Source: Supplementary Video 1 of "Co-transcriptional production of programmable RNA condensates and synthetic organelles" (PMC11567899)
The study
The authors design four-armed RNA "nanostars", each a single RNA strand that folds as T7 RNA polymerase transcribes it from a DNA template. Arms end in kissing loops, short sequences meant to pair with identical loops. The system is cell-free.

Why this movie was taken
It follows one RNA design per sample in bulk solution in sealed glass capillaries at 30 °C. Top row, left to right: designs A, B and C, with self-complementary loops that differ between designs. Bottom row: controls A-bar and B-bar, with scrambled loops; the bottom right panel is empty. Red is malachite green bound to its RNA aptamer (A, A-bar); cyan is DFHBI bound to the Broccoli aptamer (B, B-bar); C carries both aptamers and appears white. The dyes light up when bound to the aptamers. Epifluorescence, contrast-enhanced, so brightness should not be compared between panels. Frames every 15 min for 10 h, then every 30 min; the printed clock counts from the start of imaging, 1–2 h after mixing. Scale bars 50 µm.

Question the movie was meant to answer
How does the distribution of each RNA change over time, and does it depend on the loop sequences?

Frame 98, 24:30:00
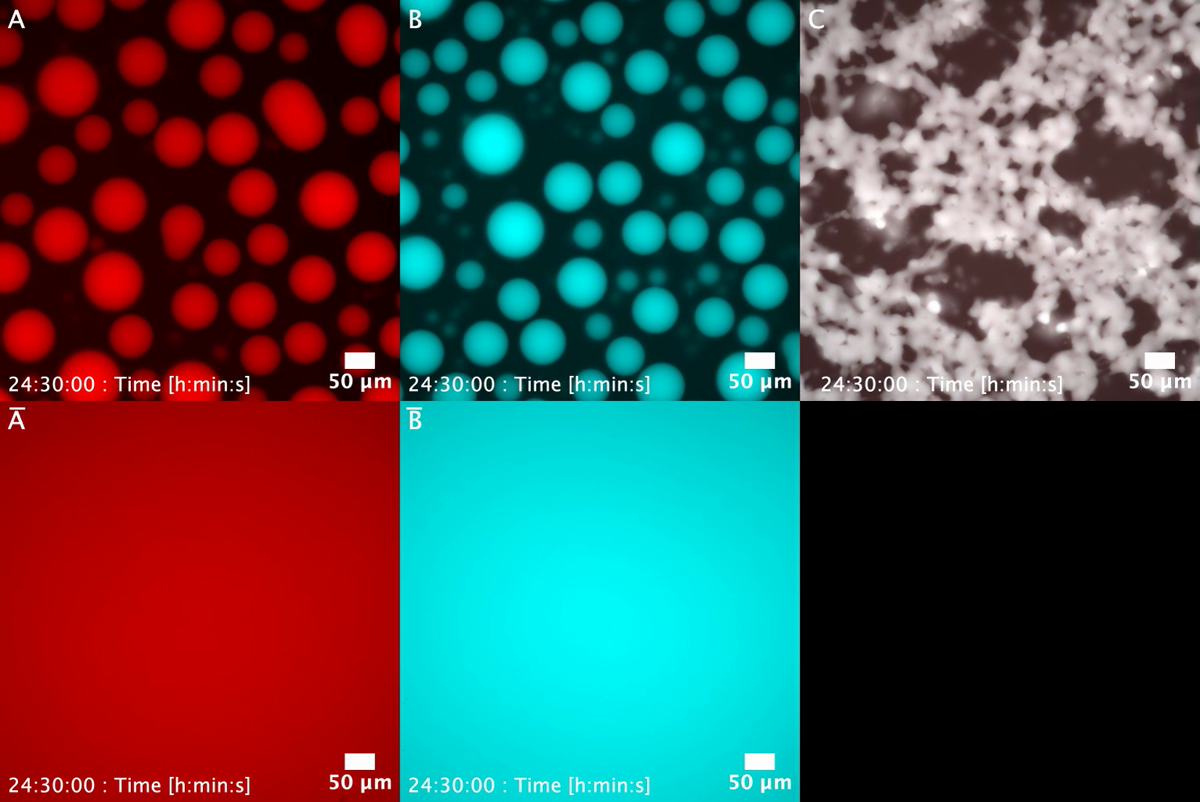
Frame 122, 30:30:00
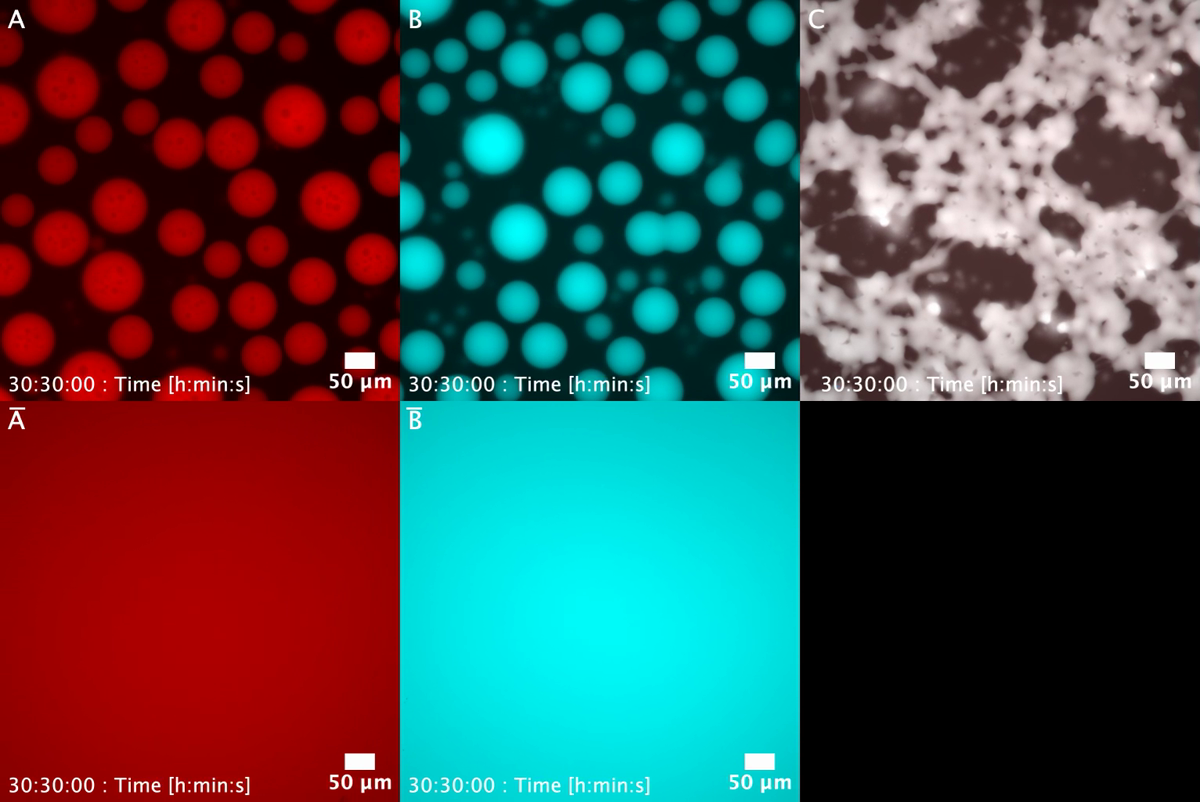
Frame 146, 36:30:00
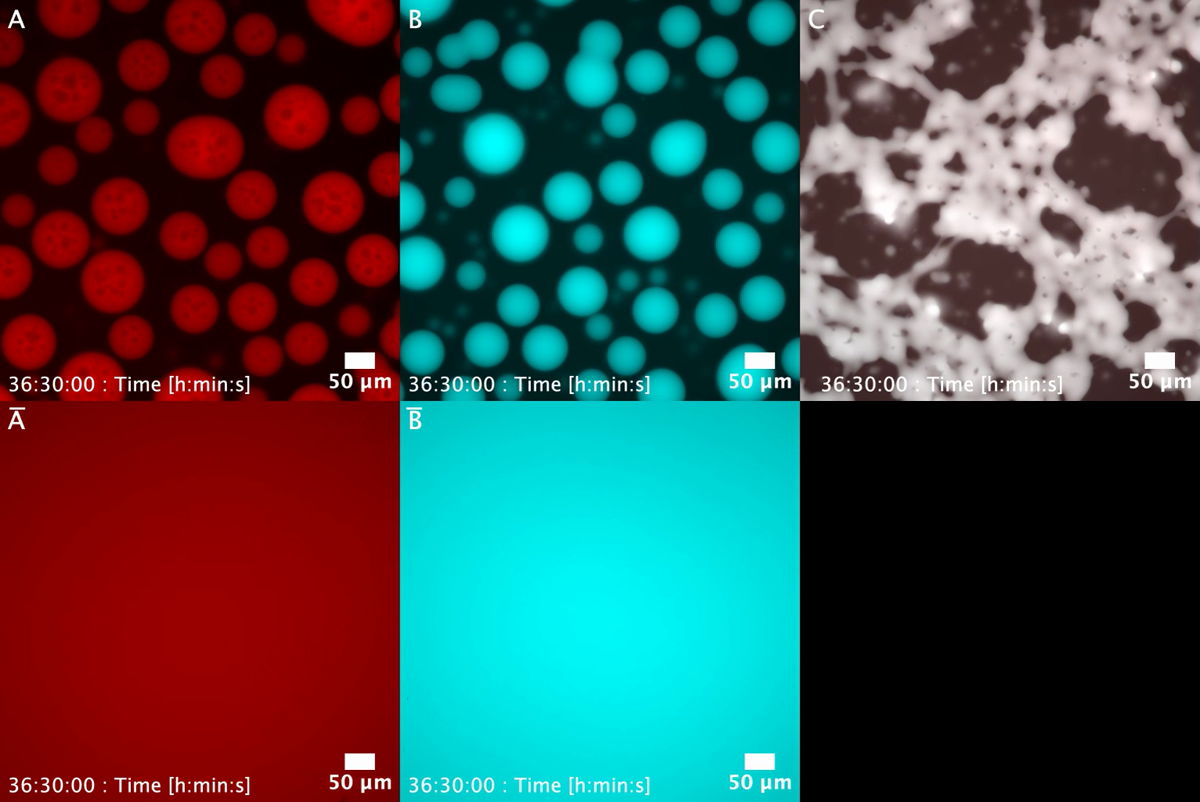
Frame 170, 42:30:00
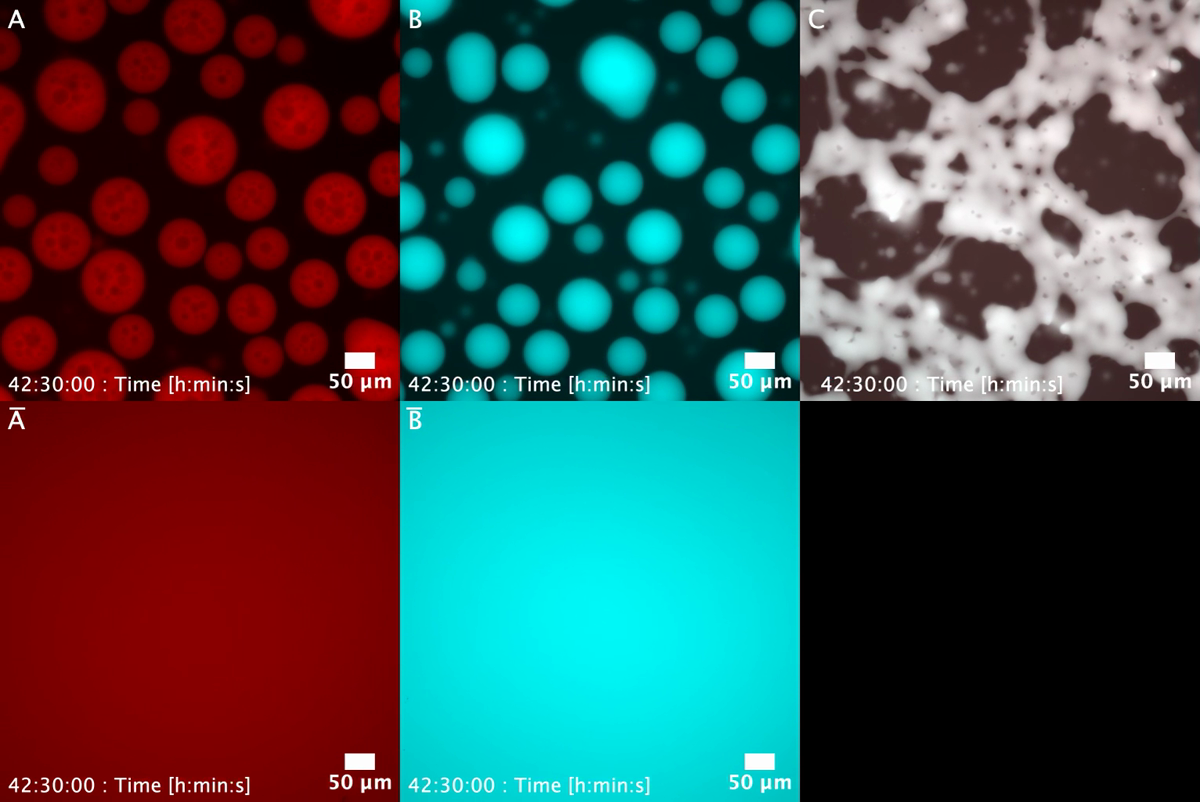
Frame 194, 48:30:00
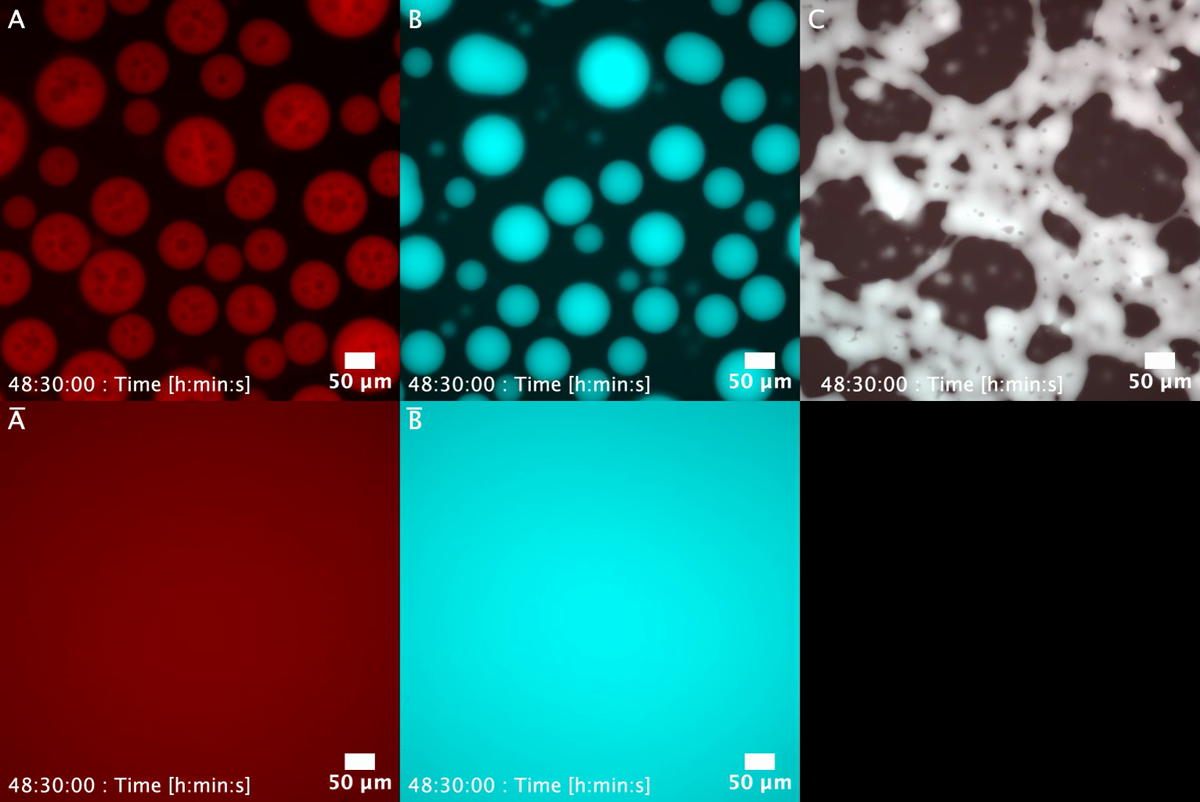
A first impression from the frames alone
Late RNA-poor pockets open in A (and probably C), the two malachite-green samples, but not in B. Seen: from about 26 h, dark spots appear inside A droplets, including ones that had not fused. They become fewer, rounder and larger by 48:30. C's strands also hold small dark pores, though some may be leftover network gaps. B, in droplets as large or larger, shows no clear pockets. Transcription had apparently stopped feeding droplets more than 15 h earlier, so this is ageing of a finished condensate and not growth. Inference: the pockets follow the malachite green aptamer and dye as well as loop sequence, so dye-sensitised RNA damage, general strand breakage or weaker A loops could each move the dense phase back toward its demixing limit. A and B differ in both loops and aptamers, so the movie cannot separate these.

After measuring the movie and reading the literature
Ageing RNA droplets develop holes inside
After about a day, dark holes open and grow inside nearly all droplets of one designed RNA (21 of 22 by 48 h, against 1 of 24 for a second design), larger droplets first; the source paper already reports this bubbling, and its cause was not tested.

What is untested comes first: there is no gel of aged RNA, no dye-free or unexposed sample and no aptamer swap, so the cause of these pockets is inferred.

The pockets themselves are real. At 48.5 h, 21 of 22 A droplets exceed the texture threshold, against 1 of 24 B droplets; at 26 h it was 1 of 25 and 0 of 36. Median texture in A rises from 1.3% to 6.0% while B stays near 0.9-1.0%. Local-contrast images show fine speckle turning into round holes. Holes grow from about 6 to 10.5 um, but the claim that they become fewer is not confirmed: detected pockets per droplet rise. Larger droplets start first (24 of 25 with an onset, rho -0.83). A cruder threshold gave no significant link, and detection may favour large droplets. C was judged only by eye.

The link to malachite green is weakened, not excluded. In one of five A/B mixtures, large B droplets, which lack that aptamer, also gain spots; the one spot tested is absent from the A channel. B stays smooth in the other four mixtures and in the main movie, and A pockets in mixtures are faint, so sample and design matter as well as size.

Heating gives a similar look: A roughens at about 36-40 C and B at 42-44 C, in 5-8 droplets per step, and C becomes foamy near 50 C. That matches the published melting order. Ageing may therefore resemble a slow approach to melting, with the weakest design first. C, with the highest melting point, still has some pores, which does not fit neatly.

Light, nucleases and hydrolysis remain open. Smooth confocal A droplets hint at light, but exposure and temperature are not stated and C is porous in the same figure. Onset does not follow distance from the field centre.

The source paper already reports bubbling, most prominent in A, ascribes it to nucleases or photo-degradation and links it to A's lower melting temperature; Fig. S5 shows it. Vacuoles from cutting DNA nanostar droplets are also known. Only onset times, size order and the single B mixture are left, hence the low score. The decisive test is unexposed and dye-free A at 48 h and 30 C beside exposed A, with a denaturing gel of each.

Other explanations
1. Damage that needs RNA-bound malachite green (the first reader's emphasis): not required for the spots in B at ratio 0.25 (1 of 5 mixtures; one spot checked in both channels). It may still add to the effect in A, where pockets are far stronger; free dye is in every sample. About 15% as the main cause in A.
2. Light damage generally, offered by the paper. For: confocal A droplets after >48 h look smooth. Against a clean reading: exposure and temperature of those regions are not stated, and C shows small pores in the same confocal figure. Onset does not follow distance from the field centre (p=0.11), though diffusion could blur it; C's malachite green hardly fades. About 35% as the agent.
3. Nucleases or hydrolysis in the dark: about 45% as the agent; no direct evidence.
4. Dark RNA that no longer binds dye, or solid inclusions: about 10%. Round growing holes argue against it, but no second label was used.
5. Buffer trapped by fusion: unlikely as the main cause, since droplets tracked without fusing form pockets.
6. Display, focus or bleaching artefact: about 2%.

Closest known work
Nearest opened outside paper: PMC10275875 (passages). Vacuoles form in DNA nanostar droplets cut by restriction enzymes, attributed to osmotic pressure of fragments, in 'certain larger droplets'. Same: internal dilute inclusions, larger droplets favoured. Differs: DNA, added enzyme, growth and popping over tens of minutes.
Source paper PMC11567899 (opened): same bubbles, same sample, same A-first order, and the same damage and melting-point explanation.
Left as new: only the onset times, the size order in RNA A, and B spots in one mixture.
Abstract openings only, not opened: PMC13680278 (vacuoles in RNA nanostar droplets from mutant RNAs); PMC11289419 (orthogonal RNA nanostar condensates). The search on malachite green photodamage found nothing on point.

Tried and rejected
Fixed 6% top-hat onset: weak size link (-0.32, p=0.12) and false positives; replaced by rms against each droplet's own baseline, a choice made after seeing the first result.
Distance from field centre as a light-dose test: not significant.
Fading as a light clock: not usable. C's red scarcely falls (196.8 to 192.8), red in the A-bar plus B mixture falls 237 to 191, and A-bar red rises in synthetic cells.
A droplet hiding the B spot: rejected for the one spot tested.
Smooth confocal A as proof of light damage: not accepted, since conditions are unknown and C is porous there.
Cooling as the reason for smooth confocal A: weakly tested; at 25 C large A droplets still show faint pockets (4 droplets, darkest 1% -5.8%).
rms in small A droplets at ratio 0.25 is high (about 2.3%) from frame 80 onward with no visible holes, so the measure is unreliable for small droplets in that smaller movie.

